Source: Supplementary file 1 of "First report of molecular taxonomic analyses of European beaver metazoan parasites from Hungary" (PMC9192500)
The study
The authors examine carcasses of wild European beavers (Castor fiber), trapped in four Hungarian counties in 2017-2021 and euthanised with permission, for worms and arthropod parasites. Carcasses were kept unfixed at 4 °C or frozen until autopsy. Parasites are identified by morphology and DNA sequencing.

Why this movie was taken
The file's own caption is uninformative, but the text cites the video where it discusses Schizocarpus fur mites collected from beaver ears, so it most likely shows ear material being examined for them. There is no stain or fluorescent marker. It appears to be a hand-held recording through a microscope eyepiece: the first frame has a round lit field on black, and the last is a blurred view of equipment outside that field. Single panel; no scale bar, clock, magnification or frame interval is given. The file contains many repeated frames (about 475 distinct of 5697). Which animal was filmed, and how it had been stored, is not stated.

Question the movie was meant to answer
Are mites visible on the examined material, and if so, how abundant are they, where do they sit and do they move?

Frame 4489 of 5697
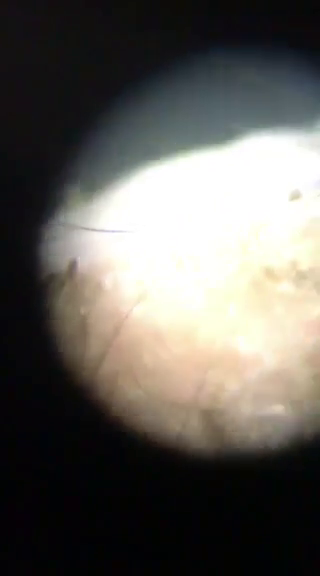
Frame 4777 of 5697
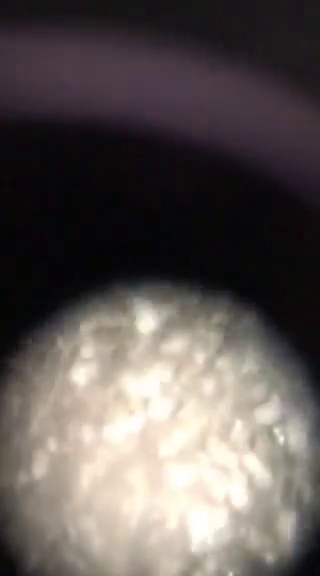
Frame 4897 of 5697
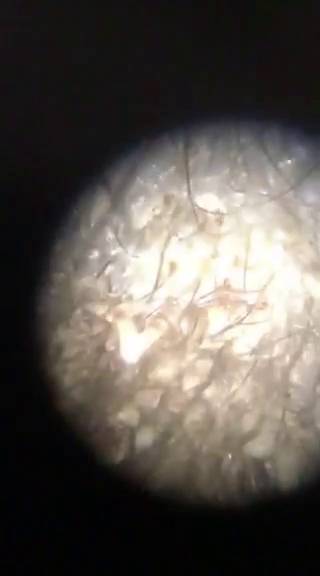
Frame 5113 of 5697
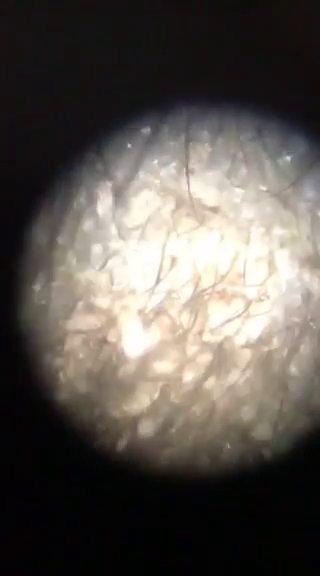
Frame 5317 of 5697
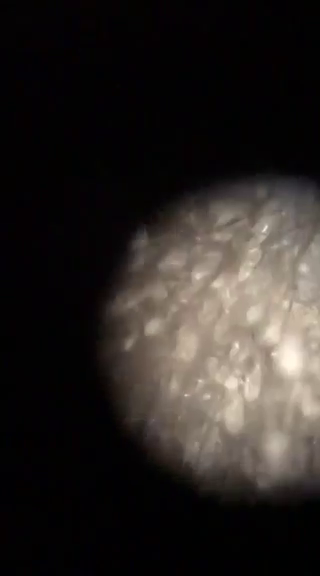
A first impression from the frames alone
A brown-ended body swings about its hair and partly back while its surroundings stay fixed. At 4876 the pale part is a narrow, streaked form with its brown knob at the hair's curved end. At 4897 it is broad and lies across the hair. At 5038 it lies close to the shaft, and the notes record a partial return by 5113. The forked hair, reddish knobs and neighbouring dark spots keep their spacing. A reversing swing about one end is hard to get from a loose flake on a still hair, but would follow if a mite keeps its front clasp while the hind body pivots. From other work, Schizocarpus clasps hairs with modified front legs. If the body is a live mite, this also shows survival after host death. That would favour chilled rather than frozen storage, which is an inference because storage of this animal is not stated. No legs are resolved.

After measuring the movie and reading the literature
One fur mite moves from hair to hair
In a video of tissue from dead beavers, probably an ear, one pale, brown-headed mite swings its body partly back and forth and shifts its head end from one hair to the next while the hairs stay still, so it was very probably alive when filmed.

What cannot be tested comes first: the movie has no clock, no scale and no resolved legs, and the filmed mite was not recovered. There is one event, in one mite. Of five mites that could be followed, the other four kept their brown front end in place.

The event itself is real. The movie is a hand-held view of hairy skin crowded with pale bodies. I aligned 28 frames on everything except the body in question. After alignment the hair shaft stays within 2 px and a reddish knob within 4.5 px. The body does not stay. At 4881 its brown end sits on the fork of the upright hair. It is beside the fork at 4891, below the curved upper hair at 4901, and on that hair at 4911; by 5011 it lies between the two. The contrast of the fork and upper-hair sites changes over accordingly.

The body axis turns as well. Its return from about 136-161 degrees at 4921 to about 100 at 5021, then out to 134-144 at 5081, appears in six of six measurement settings. The first swing, from about 81-102 to 150-165 degrees, appears in the three settings that include the whole body. It is lost in two of the three that cut off its lower part. The axis of a quiet mite scatters over 20 degrees.

The proposed mechanism needs correcting. The front end moves by about half a body length, so this is not a hind body pivoting on a kept clasp. Letting go, taking a new hold and turning is the better account, but the grip itself is not seen. A swap of two mites at the camera jump was checked: the brown end passes through intermediate places, which makes it unlikely, though 4891 is overexposed.

That the mite was alive is a strong inference from a reversing motion on still hairs. Identity rests on Fig. 3 and on the paper citing the video for ear Schizocarpus. The step to chilled storage is unsupported, as the paper gives both storage methods and does not say which animal was filmed.

In the passages found, the paper mentions motility only for the beetle. A Swedish survey gives the same mites in every ear examined, again without movement in the passages read. A fur mite crawling on dead tissue is expected biology, so this is a modest result. Filming fresh ear skin with a clock and scale, then mounting the same mite, would settle what remains.

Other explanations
1. Pivot about one kept clasp: the brown end relocates, so this could cover only part of the later swing; about 7% as the whole account.
2. Two different mites swapped at the 4881-4901 jump: tested in a check. The brown end is at an intermediate place at 4891 and 4901 and no second brown end is left at the fork beyond the hair's own dark junction; about 5%. 4891 is overexposed, so not zero. The return swing would stand anyway.
3. Flake or dead mite moved by draught, drying, lamp heat or handling: hairs do not move and the motion reverses; about 4%. Not directly testable here.
4. Exposure, focus or parallax: cannot carry a brown knob from one fixed hair to another; about 2%.
5. Beetle larva (Platypsyllus larvae were also collected, no larva figured): about 5% for identity; shape and brown front fit Fig. 3 better.

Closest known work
Nearest, opened (passages): PMC9192500, the source; same video and ear mites, reports presence and number, not movement found.
PMC8176557, opened (passages): all examined Swedish beaver ears carried Schizocarpus, mean 270.5 mites per beaver; same site, no movement or survival in the passages read.
PMC12672789, opened (passages): video of walking and attachment in Orthohalarachne attenuata, a pinniped nasal mite; same kind of observation, different mite order and substrate.
PMC10704874, not opened: search result only, cat fur mite Lynxacarus.
What is left as new: a described instance of one beaver fur mite moving its front end between hairs. Eight searches found no open paper on this; older specialist literature was not reachable. That fur mites climb hairs and can outlive the host for a time is established knowledge.

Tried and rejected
Seven-point tracking was replaced because two landmarks drifted, with residuals up to 15 px. A single-setting axis claim (a check changed its region limit at 4890) was replaced by six fixed settings, two of which lose the first swing. The two-mite swap was tested on enlarged frames 4841-4931 and made unlikely. Four other mites were followed as controls; none re-gripped. A claim of several moving mites was dropped: hot spots lie in partly saturated skin. The chilled-versus-frozen inference was dropped, because storage of this animal is not stated. Not possible here: speed or size (no clock or scale) and mounting the same mite.

